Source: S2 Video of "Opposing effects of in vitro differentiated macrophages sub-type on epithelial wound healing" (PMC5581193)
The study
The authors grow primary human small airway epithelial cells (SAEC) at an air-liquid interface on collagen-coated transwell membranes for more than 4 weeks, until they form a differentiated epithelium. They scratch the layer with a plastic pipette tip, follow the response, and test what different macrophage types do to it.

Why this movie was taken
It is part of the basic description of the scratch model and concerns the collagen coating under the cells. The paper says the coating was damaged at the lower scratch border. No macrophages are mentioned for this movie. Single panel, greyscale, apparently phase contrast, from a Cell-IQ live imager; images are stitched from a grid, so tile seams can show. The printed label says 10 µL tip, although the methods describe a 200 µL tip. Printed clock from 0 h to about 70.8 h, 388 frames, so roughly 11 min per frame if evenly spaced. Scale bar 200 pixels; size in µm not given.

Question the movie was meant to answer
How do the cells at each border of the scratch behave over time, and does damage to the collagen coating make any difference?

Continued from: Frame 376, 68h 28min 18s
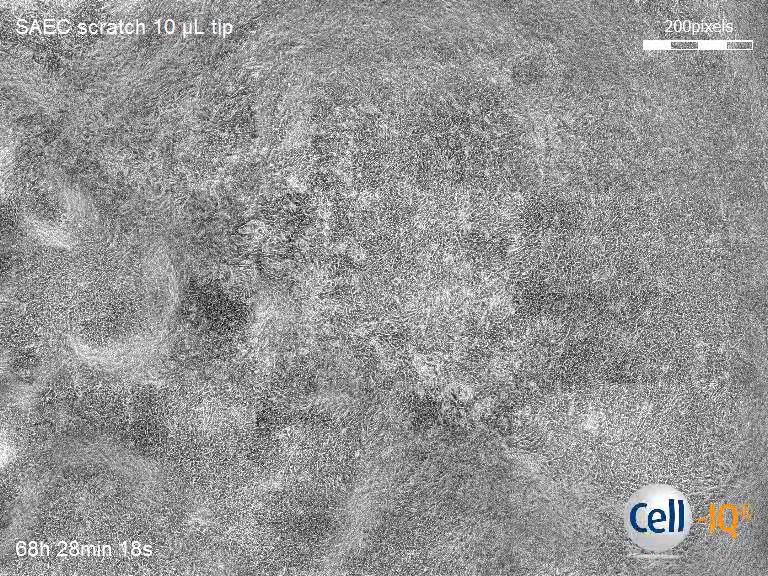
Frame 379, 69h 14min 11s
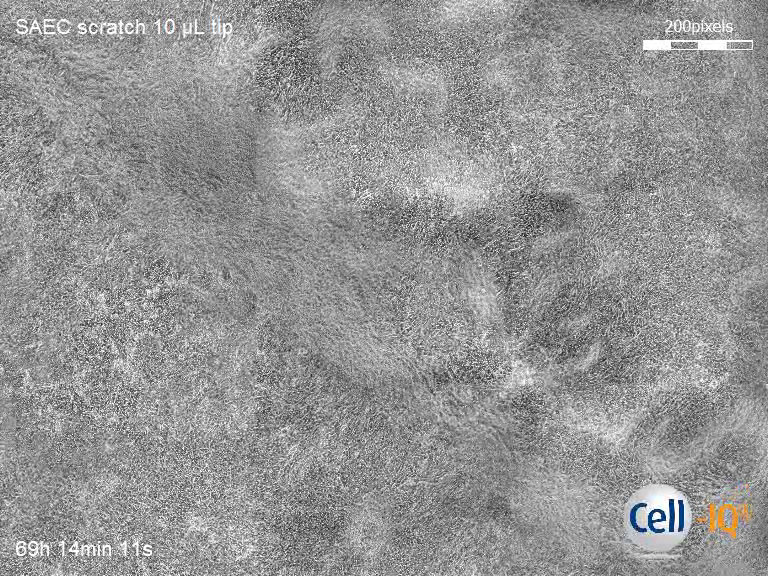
The repaired epithelium shows no reopening or border advance, while the layer that probably lies on it shifts again. At 69.1 hours a smooth veil covers much of the upper sheet. Less than three minutes later it lies mainly over the former wound, and after five more it has narrowed to a diagonal band, with grainy, cobbled tissue exposed on both sides. The net shift looks to be from the upper sheet toward the former wound, though so few samples cannot establish a steady flow.

Fine streaks within the veil follow its curve, as stretched mucus strands might, and beating cilia could be driving it. Abrupt cuts at tile seams could mean it moved between tile captures, or that focus differed. Curved patches near one end of the wound nearly hold their shape meanwhile, so some material may be trapped or stuck there.

The cluster of rounded bodies I used as a fixed landmark is no longer identifiable, so it may have been part of the surface layer rather than the tissue.

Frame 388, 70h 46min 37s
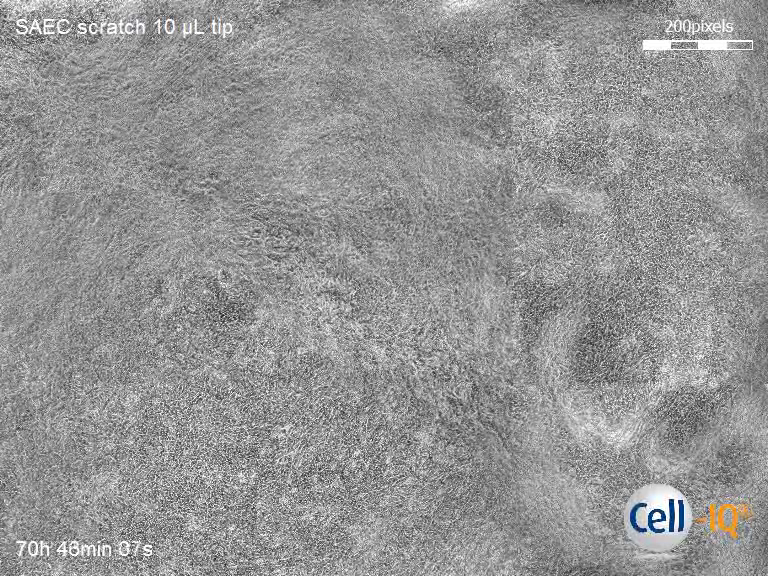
The repaired epithelium stays closed to the end, with no bare floor reopening and no clear advance from either side. The change is again in the smooth veil. It lies mostly over the upper sheet at 69.9 hours, spreads across the former wound within about five minutes, and has drawn back by 70.6 to expose cobbled tissue in the same zone. It then partly extends again. This back-and-forth weakens my suggestion of a net shift toward the wound. Mucus swirled by cilia could do it. A regular refocusing cycle is not supported, because across many hours scenes one imaging visit apart are no more alike at the same point of the visit than at different points; irregular refocusing, with cuts at tile seams, remains possible.

Near one end, the curved streaks fade, return and are replaced by a broad loop, so they were not stuck in place; dark hollows farther along persist and may be folds or trapped mucus.

Overall, the upper sheet did nearly all of the closing and slowed at the strip, while the lower border added only a late, small creep. That fits damaged collagen hindering migration, but injury to the lower cells, or ordinary inequality between borders, remains unexcluded.

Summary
A differentiated airway epithelium closes a wound when border cells crawl over exposed matrix and, in other epithelia, exchange pulling forces with followers through their junctions (PMC6110746). Here the upper border began advancing within about 45 minutes. From about 3 hours, streaks pointing into the wound appeared behind it and spread back by 10 to 14 hours, probably cells elongating and aligning as a connected sheet. The sheet crossed the speckled floor at a fairly steady pace, reached the smooth strip beside the lower border at roughly 17 to 20 hours, and from about 22 hours moved inward at roughly a third of its former rate, partly deflected along the strip. The strip gained fine wavy lines, narrowed to a fibrous band by 33 hours, and gave way to coarse, cobbled tissue after about 35 to 37 hours, so the wound was bridged along most of its visible length by 41.6 hours. The lower border barely moved for about 19 hours, then crept inward by only about a twentieth of the original gap, mostly after 28 hours, and its tissue aligned toward the wound. The repair then held to 70.8 hours. Broad bands that shifted within minutes after about 45.5 hours probably lay on the surface or came from irregular refocusing.

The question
The movie answers the first half fairly clearly and the second only partly. The borders behave differently: between 0 and 19 hours the upper sheet advances with aligned tissue behind it while the lower border stays in place, and nearly all later narrowing also comes from above. Damaged collagen plausibly matters, because the lower cells stall beside the smooth strip and even the migrating upper sheet slows there (about 22 to 29 hours). The strip delayed closure rather than prevented it. However, collagen is unlabelled, so calling the strip damaged coating leans on the paper. Inequality by itself proves little: another scratch from the same study, with no continuous smooth strip beside its slower border, also closed mainly from one side. Tip injury to the lower cells, crowding and fading wound signals remain possible, and this is one wound.

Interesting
1. Alignment spreads behind the upper border (3 to 19 hours) and outlasts closure: it fades first in the former gap, from about 38 hours, but farther back stays almost unchanged until about 50 hours and declines only slowly. Meanwhile the lower side becomes aligned from about 24 to 35 hours and stays so. This could mean the two sheets become mechanically coupled and tension persists. I am moderately confident of the pattern, less of the cause. Test with labelled membranes, traction force microscopy and E-cadherin or myosin inhibition.

2. The smooth strip turns wavy, then fibrous, as the upper sheet arrives (17 to 34 hours), and material along it slides lengthwise, reversing direction at about 28.5 hours. Cells may be gathering and dragging loosened collagen, or thin cells may be turning along it. Confidence in the cause is low to moderate. Test with fluorescent collagen and nuclear labels, myosin or metalloproteinase inhibitors, and deliberate coating damage without cell injury.

3. After closure, smooth veils come and go within minutes over cobbled tissue that returns in the same zone, though its fine pattern changes over hours. Cilia-driven mucus could explain the veils, perhaps indicating retained function. A regular focus cycle is not supported, but cuts at tile seams keep irregular refocusing possible. Confidence is low. Test with surface beads, fixed-focus fast imaging and an apical wash.

